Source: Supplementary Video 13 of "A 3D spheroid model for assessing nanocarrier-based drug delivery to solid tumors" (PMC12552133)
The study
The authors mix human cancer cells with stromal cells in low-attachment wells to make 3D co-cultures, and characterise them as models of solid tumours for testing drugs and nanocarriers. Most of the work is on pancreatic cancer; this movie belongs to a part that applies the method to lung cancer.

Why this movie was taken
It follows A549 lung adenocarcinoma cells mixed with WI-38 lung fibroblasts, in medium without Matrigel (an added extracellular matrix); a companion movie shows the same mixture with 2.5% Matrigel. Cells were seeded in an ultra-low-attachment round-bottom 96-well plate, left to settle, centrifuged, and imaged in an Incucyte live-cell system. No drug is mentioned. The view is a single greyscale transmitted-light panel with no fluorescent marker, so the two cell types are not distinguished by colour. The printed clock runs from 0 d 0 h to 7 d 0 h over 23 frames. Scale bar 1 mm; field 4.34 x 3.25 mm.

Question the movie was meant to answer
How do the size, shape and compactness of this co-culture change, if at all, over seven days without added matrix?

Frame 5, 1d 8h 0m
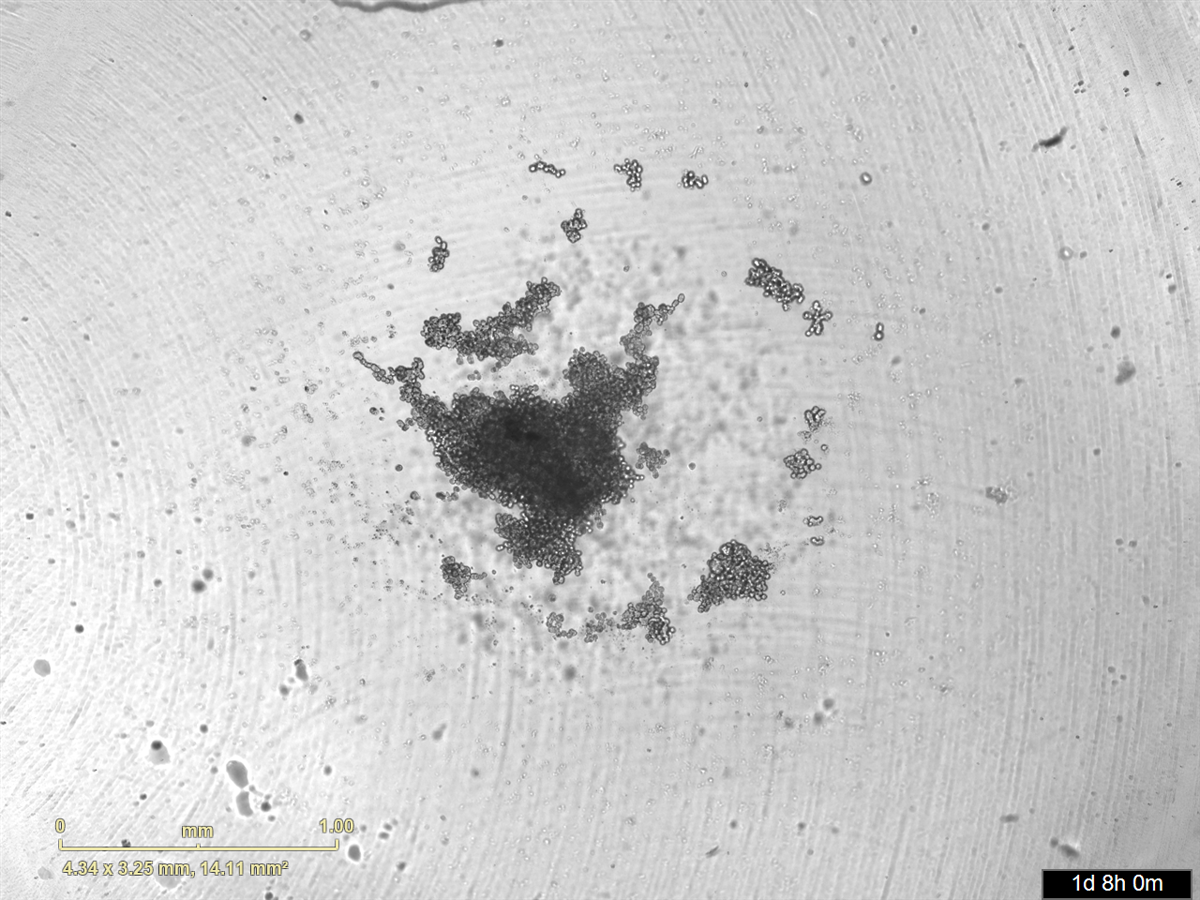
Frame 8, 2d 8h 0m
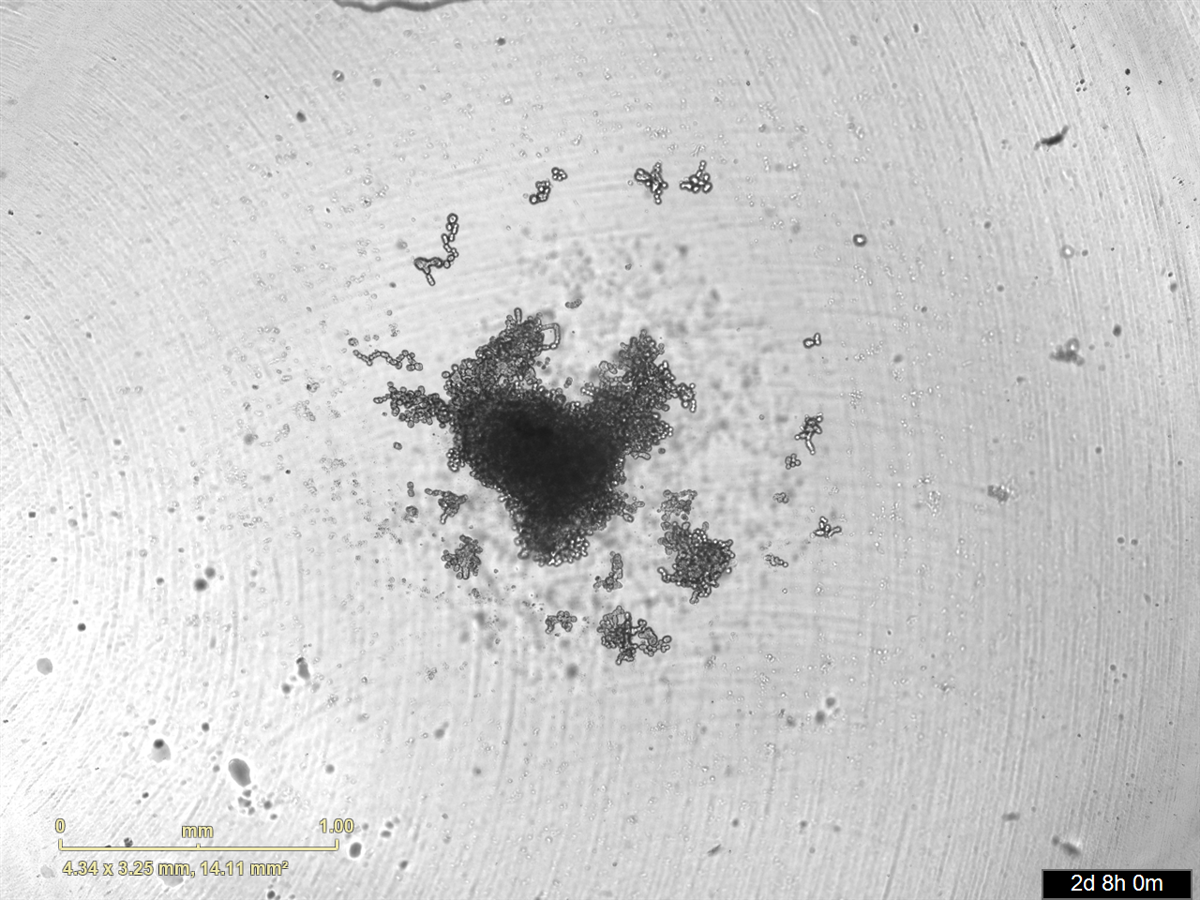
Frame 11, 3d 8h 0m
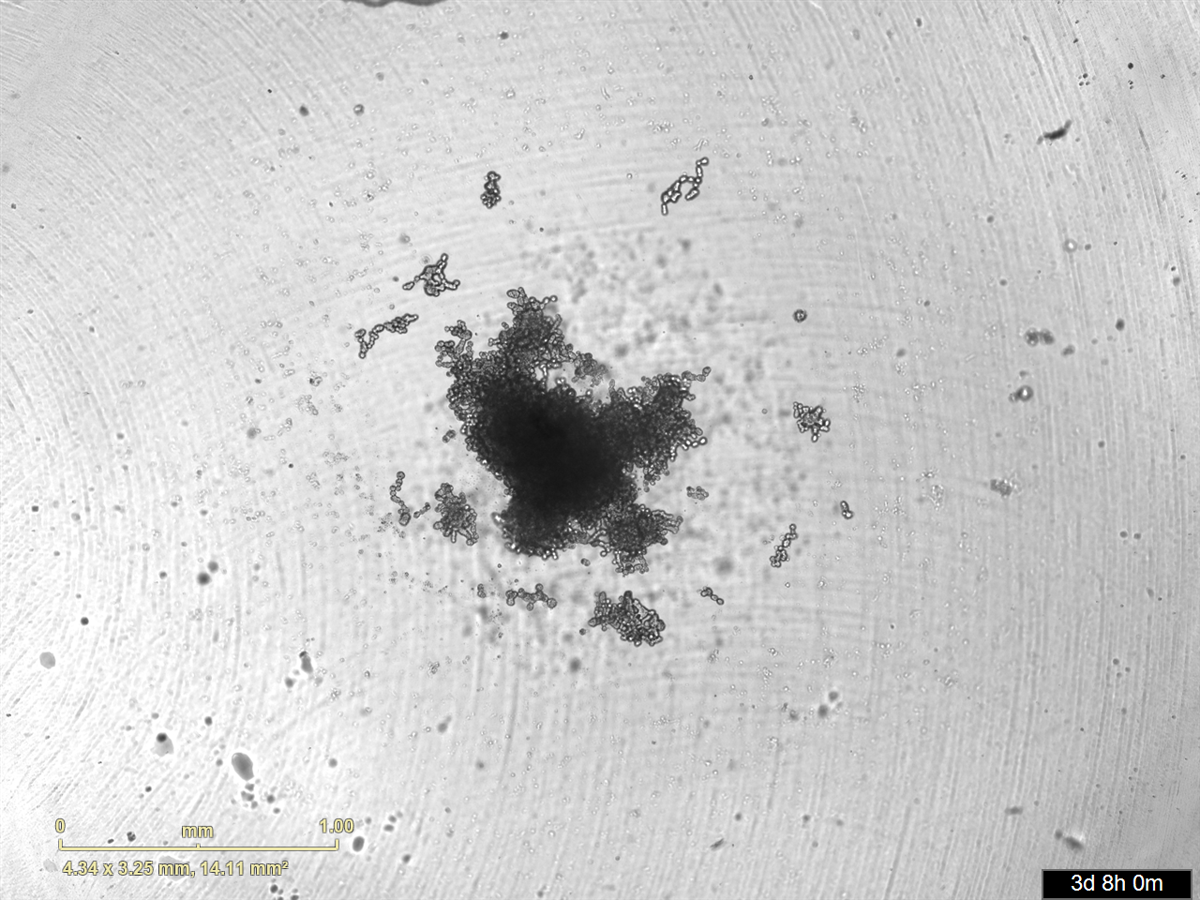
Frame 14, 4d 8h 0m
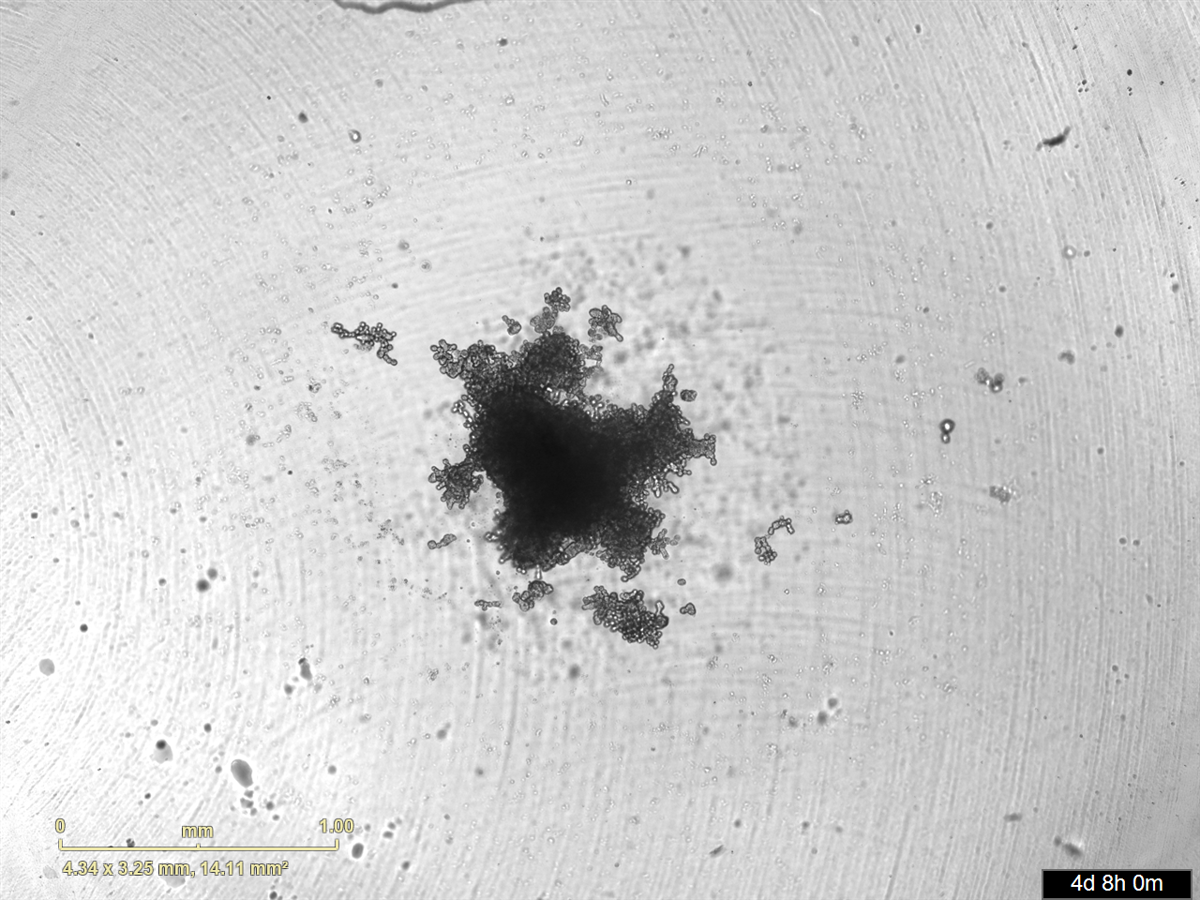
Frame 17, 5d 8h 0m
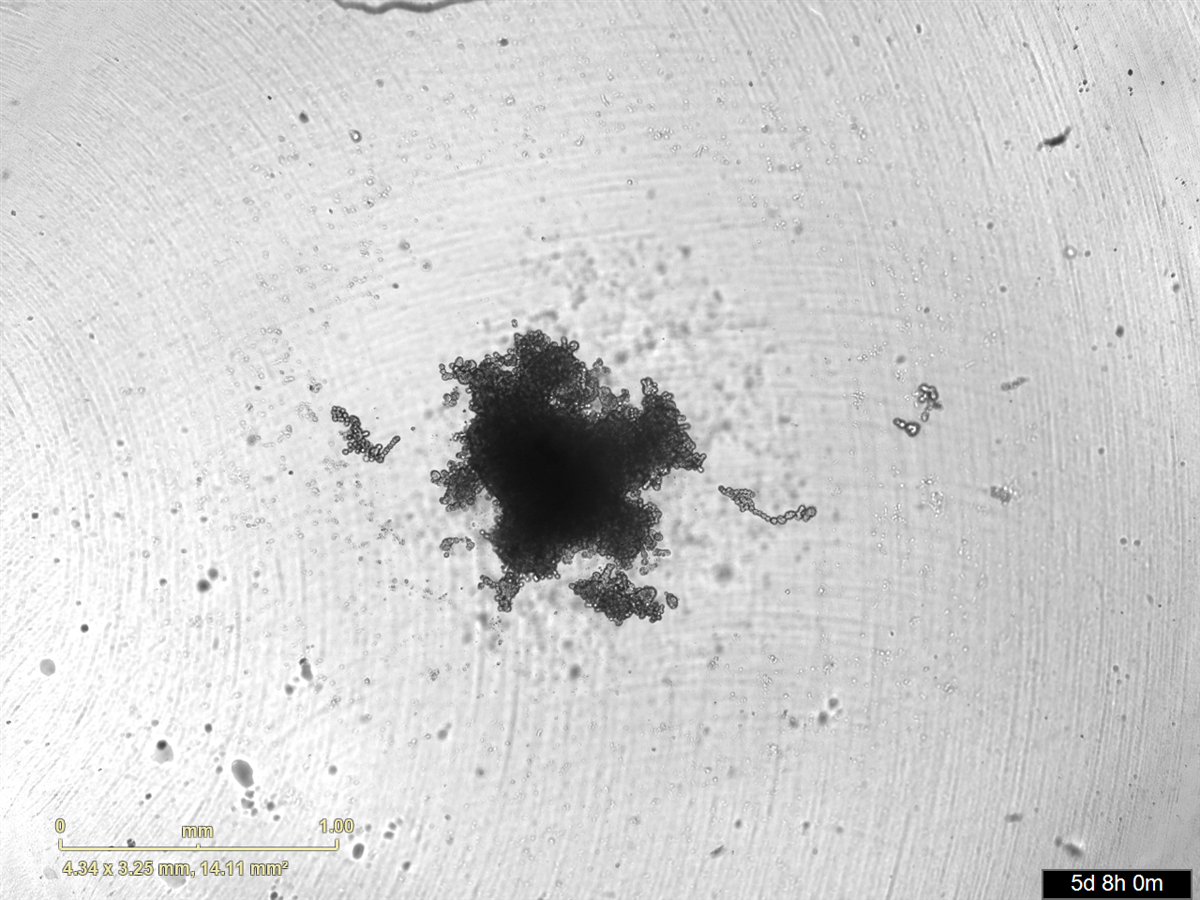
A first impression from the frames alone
Compact clumps turn into one-cell-wide files, some of which close into loops. Seen: rim clumps that were several cells thick at 1 d become branched files by 2 d 8 h. A thin loop stands on the upper-left arm at 2 d 8 h and 2 d 16 h, and the left cluster opens into a loop at 6 d 16 h. A single file on the right persists for days. Established: adhesion and surface tension normally favour rounding, so a floating clump becoming a file is opposite to the expected compaction. Inference: daughters staying attached end to end with few new side contacts, polarised adhesion, or a fibroblast or matrix strand acting as a backbone could make files. Closed loops could be a file whose tips stick together.

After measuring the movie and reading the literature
Some floating lung cancer clumps unfold into strings
In one matrix-free well of lung cancer cells and fibroblasts, two of five small floating clumps followed opened into branched strings and then folded up again, while one went the other way, so this is passing shape change in loose clumps and not a general turn into strings.

The tests that would settle the cause (division counts, cell-type labels, single-cell-type wells, a replicate) cannot be run on this movie, so only shapes are established.

Without matrix, most cells of this lung cancer and fibroblast mixture draw into a ragged central mass within a day, leaving small fragments at the rim of the original disc. The first reader saw the fragments turn into one-cell files and loops. Of five isolated rim clumps followed from 1d8h, two opened and refolded, one went from a short file to a compact form, one showed no sustained change and one was lost by the next frame. In the clearest case projected area rose from 7050 to 15290 um2 and solidity fell from 0.87 to 0.57 in 24 h; eight hours later solidity was 0.80 and area 14218 um2. The thickest part of both opening clumps did not thin (61 to 56 um in the first), so these are arms growing from a thick node.

The right-hand file has another origin: two short fragments joined by frame 14 and the object lengthened from 234 to 467 um by frame 18, probably taking up a doublet, before the main mass captured it. Of three loops examined, one is a true one-cell beaded arc; it appears within one 8 h interval. One is a thicker cluster that closes and fills; the third is a thick cluster bent against the mass. No free file was seen to close on itself.

Population measures show no rise in files. The chain filter gave similar counts in the Matrigel and PANC-1 movies and fires on scratches in BxPC-3, so it cannot show specificity. By eye, 0 of 3 other movies have comparable files, and the Matrigel companion is compact from 8 h.

The best reading is slow, interrupted compaction: weakly held fragments gain cells and tip contacts, unfold, fold and merge. Growth is inferred from area retained after refolding, but 8 h area steps of 38-46% are too quick for division alone, so capture or flattening contributes. Unfinished abscission, known in suspended fibroblasts and NMuMG cells, and a fibroblast backbone both remain untested.

The paper calls this condition loose aggregates and prints daily frames in Fig. 6A without describing files in the passages read. Loose, irregular A549 aggregates are known. What is left is a small descriptive detail from one well. Next: nuclear label, 20 min imaging, A549 alone, and a division block.

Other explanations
A) Unfolding, flattening or fluid/handling motion of loose clumps with little growth (~23%). For: fast area steps and large shape changes between frames, and one clump going the other way. Against: area is largely kept after refolding.
B) Daughters kept end to end by unfinished abscission in suspension (~7% as main cause). For: beaded and paired cells; halted abscission in suspended fibroblasts and NMuMG in PMC5823655. Against: not shown in A549; one file forms by joining fragments; the upper arc appears within one 8 h interval. Untested.
C) Fibroblast or matrix strand as backbone (~6%). For: WI-38 is present, and fibronectin is abundant in the spheroid sections. Against: no strand visible between beads. Untested, no marker.
D) Edge-on view or focus artefact (~4%). Against: individual sharp cells resolve along the chains.

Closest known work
Nearest: PMC12552133 (source, opened in passages), same condition reported as loose aggregates. Left as new: only the description of transient files in 2 of 5 clumps and one end-to-end joining.
PMC11499447 (opened, passages): A549 in low attachment begins loosely organised, then a denser core with sparser outer layer; no files in the passages.
PMC3963897 (opened, passages): A549 alone rugged and easily disrupted at 5 d; tight with SV-80 fibroblasts; other fibroblast, ratio and hanging drops.
PMC5546599 (opened, passages): irregular A549 spheroids in ultra-low attachment, loosening over a month or more.
PMC8074759 (opened, passages): floating A549 join by actin-rich protrusions; possible joining mechanism.
PMC5823655 (opened, passages): halted abscission in suspension, not A549, no long chains.
PMC9394479 and PMC7140084 (opened, passages): compact against loose aggregates in breast and ovarian cells.

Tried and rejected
Temporal-background segmentation caught background texture and was discarded. Population shape and chain counts found no rise in files and no separation from control movies; debris and scratches make them non-specific, so this is neither support nor a firm null. Rejected: that the right-hand file thinned from a compact clump (two fragments joined); that opened clumps became thin throughout (thickest point unchanged); that the left loop is a one-cell file; that division alone explains the area rise (steps too fast).

